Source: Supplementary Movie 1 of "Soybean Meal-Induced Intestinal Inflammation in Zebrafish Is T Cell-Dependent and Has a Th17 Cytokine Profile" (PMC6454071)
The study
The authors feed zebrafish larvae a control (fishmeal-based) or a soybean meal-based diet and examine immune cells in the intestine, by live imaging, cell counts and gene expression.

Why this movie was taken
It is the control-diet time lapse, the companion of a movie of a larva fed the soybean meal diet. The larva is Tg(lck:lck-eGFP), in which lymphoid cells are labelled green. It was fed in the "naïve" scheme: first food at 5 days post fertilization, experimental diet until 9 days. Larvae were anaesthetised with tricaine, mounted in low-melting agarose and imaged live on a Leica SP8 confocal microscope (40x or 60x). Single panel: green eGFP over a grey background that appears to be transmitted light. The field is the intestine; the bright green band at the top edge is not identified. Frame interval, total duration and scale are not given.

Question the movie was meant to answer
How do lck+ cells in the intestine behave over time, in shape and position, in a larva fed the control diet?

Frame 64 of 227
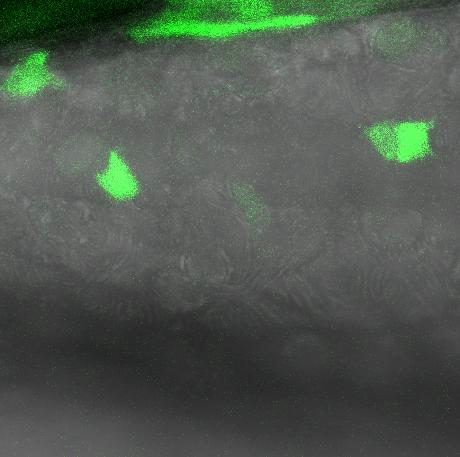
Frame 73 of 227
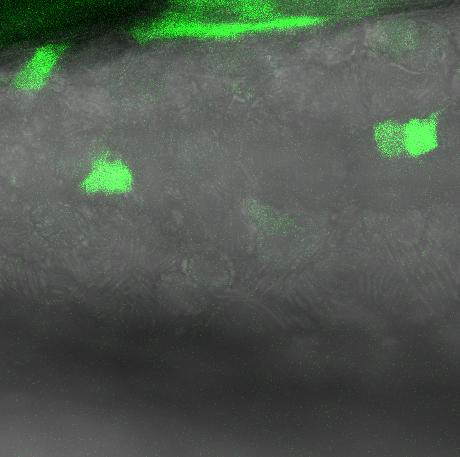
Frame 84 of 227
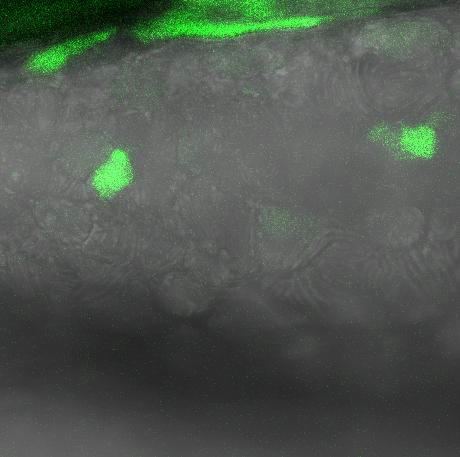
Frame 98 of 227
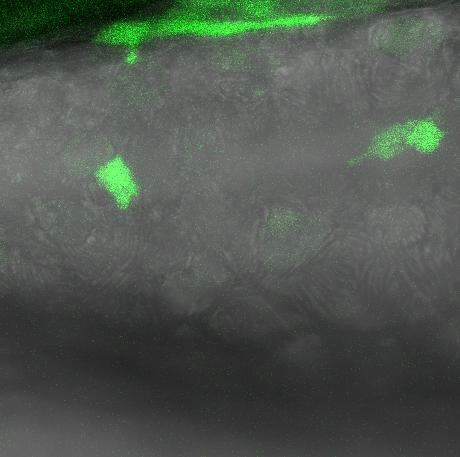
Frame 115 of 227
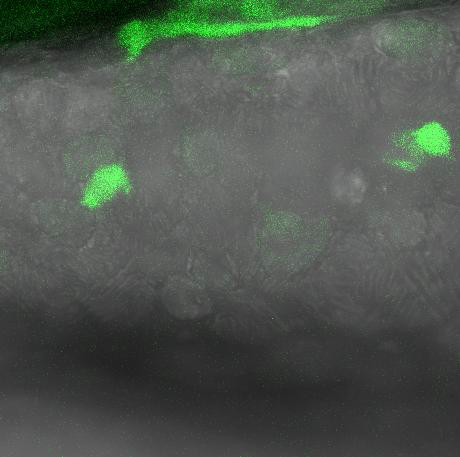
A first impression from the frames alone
The angular cell moves up to a rounded, cell-sized body and stays at its rim for the rest of the movie. The notes treat the angular cell as probing freely with small net travel. Against the rounded body, which drifts with the tissue, its path looks directed. At frame 1 a clear gap of about a cell width separates them. The cell probes toward the body at about 52 and 64-65, and from about 73-78 its edge touches or overlaps the rim in almost every sampled frame to 227, despite repeated changes of front. At 204-207 a dim lobe spreads over the body's near face and then withdraws. The deep, dim cell also paused as a cap on another such body (about 84-136), so two of about five cells docked on similar structures. The bodies could be goblet cells, other rounded epithelial cells, nuclei or vacuoles; the movie does not identify them. In mice, intraepithelial lymphocytes repeatedly contact epithelial cells, so selective docking is plausible. Chance proximity or overlap in depth remains possible.

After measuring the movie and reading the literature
Gut lymphocyte hops once, then parks beside neighbour
In one zebrafish larva on a normal diet, a gut lymphocyte of a kind described as not moving makes one straight five-minute hop of over a cell width and then sits next to a rounded body in the tissue for about 20 minutes, but chance placement in crowded tissue could explain the neighbour as well as deliberate docking.

First, what fails: docking on a chosen cell is not shown. The tests it needs most, a z-stack, a marker for the rounded body and dwell times in many cells, cannot be made on this movie, and the tests that can be made do not favour it.

What is seen is one hop in one cell of one larva. The authors write that control-diet lymphocytes move their protrusions without displacement. With tissue drift removed, this cell stays put for 34 frames, runs 56 px nearly straight in frames 35-74, about 1.4 cell diameters, and settles again. The drift runs against the hop and hides it from the eye. Matching Fig. 3P to frames gives about 7.8 s per frame: about 5 minutes for the hop and 20 for the stay.

The cell settles at a rounded, faintly green body that moves with the tissue. Contact in frames 74-150 holds for all nine settings tried (73-100% of frames). After frame 150 it ranges from 18 to 95%, so the first reader's 'almost every frame to 227' is too strong. A dim lobe covers the near face around frames 204-208. Up to 26% of the cell projects onto the body, which does not shift, so depth overlap is likely.

Against selectivity, the cell was as still before the hop, when it touched no catalogued body in 34 of 34 frames. A pair of cells on the right lies 35-58 px from all catalogued bodies, and its brighter cell is more confined later on, although it shifted about 30 px early. Random placement gives similar contact with some body in about half of trials, and 61% of random-direction hops meet one. Protrusions point at the body no more than chance. For selectivity stand the good heading, the long stay and slower movement after arrival; for this one body alone the chance figures are 7-16%, but the body was picked after seeing the track.

A second, dim cell moved down to another outline, stayed 59 frames and returned. So 2 of 5 cells paused at rounded bodies, and both of these moved more than a cell diameter.

I read this as stop-hop-stop movement in crowded tissue (inferred, about 70%). Mouse gut ILC3s are mostly arrested at rest and patrol in inflammation (PMC9477741). What remains is a modest correction: at least two control-diet lck+ cells in this movie do change position.

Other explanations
1. Selective docking on a particular cell type (about 13%). For: straight approach, long stay, lobe over the near face, second cell fitting another outline. Against: chance rates above, equal stillness off the body, farthest tip pointing within 45 degrees of the body in only 38 of 152 frames, the number expected by chance, with a peak 90-135 degrees away (59 of 152). The second cell left. No marker.
2. Depth overlap without contact (about 12%). For: single view, up to 26% projected overlap with no shift of the body, dim lobe consistent with part of the cell out of focus. Against: the edge often follows the rim, which does not prove the same depth.
3. Physical trapping in a gap between cells without recognition (about 5%). For: confined wander after arrival. Against: equally confined before the hop.
Artefacts: drift opposes the hop and is corrected; early saturation enlarges early masks and so understates the early gap; fading (cell signal 148 to 77) is met by peak-scaled masks; no splice in frame differences. None makes the hop.

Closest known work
Nearest: PMC9477741 (opened), mouse intravital imaging; villus ILC3s largely immotile at rest (over 60% of NKp46+ cells arrested) and patrolling after inflammation, with a role for CCL25. Same: mostly arrested gut lymphoid cells. Differs: mouse, ILC3s, no docking on a single cell. Left as new: one tissue-corrected hop between two stops in a zebrafish larva.
PMC8941121 (opened): introduction says homeostatic intraepithelial lymphocytes are highly motile, patrol the basement membrane and make brief excursions between epithelial cells. Differs: no chosen target cell.
PMC8152227 (opened): live movement of mouse intraepithelial lymphocytes in organoids, CD103-dependent. Differs: ex vivo.
PMC12683212 (opened): zebrafish gut immune review; passages read report no docking by lck+ cells.
PMC4889537 (opened): review; close contact of these lymphocytes with enterocytes.
All 10 searches gave no zebrafish report of such docking; open-access titles and abstracts only.

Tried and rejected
Selective docking: unsupported; random placements and headings meet some body about half the time, and the cell was as still when touching none. Drift as cause: rejected. Tips biased toward the body: at the chance rate. Continuous attachment to frame 227: depends on settings. Repeat in Video_2: not resolvable. 'The right-hand cell never moves': not true, about 30 px early. Not possible here: depth test, cell-type identity, dwell statistics over many cells.

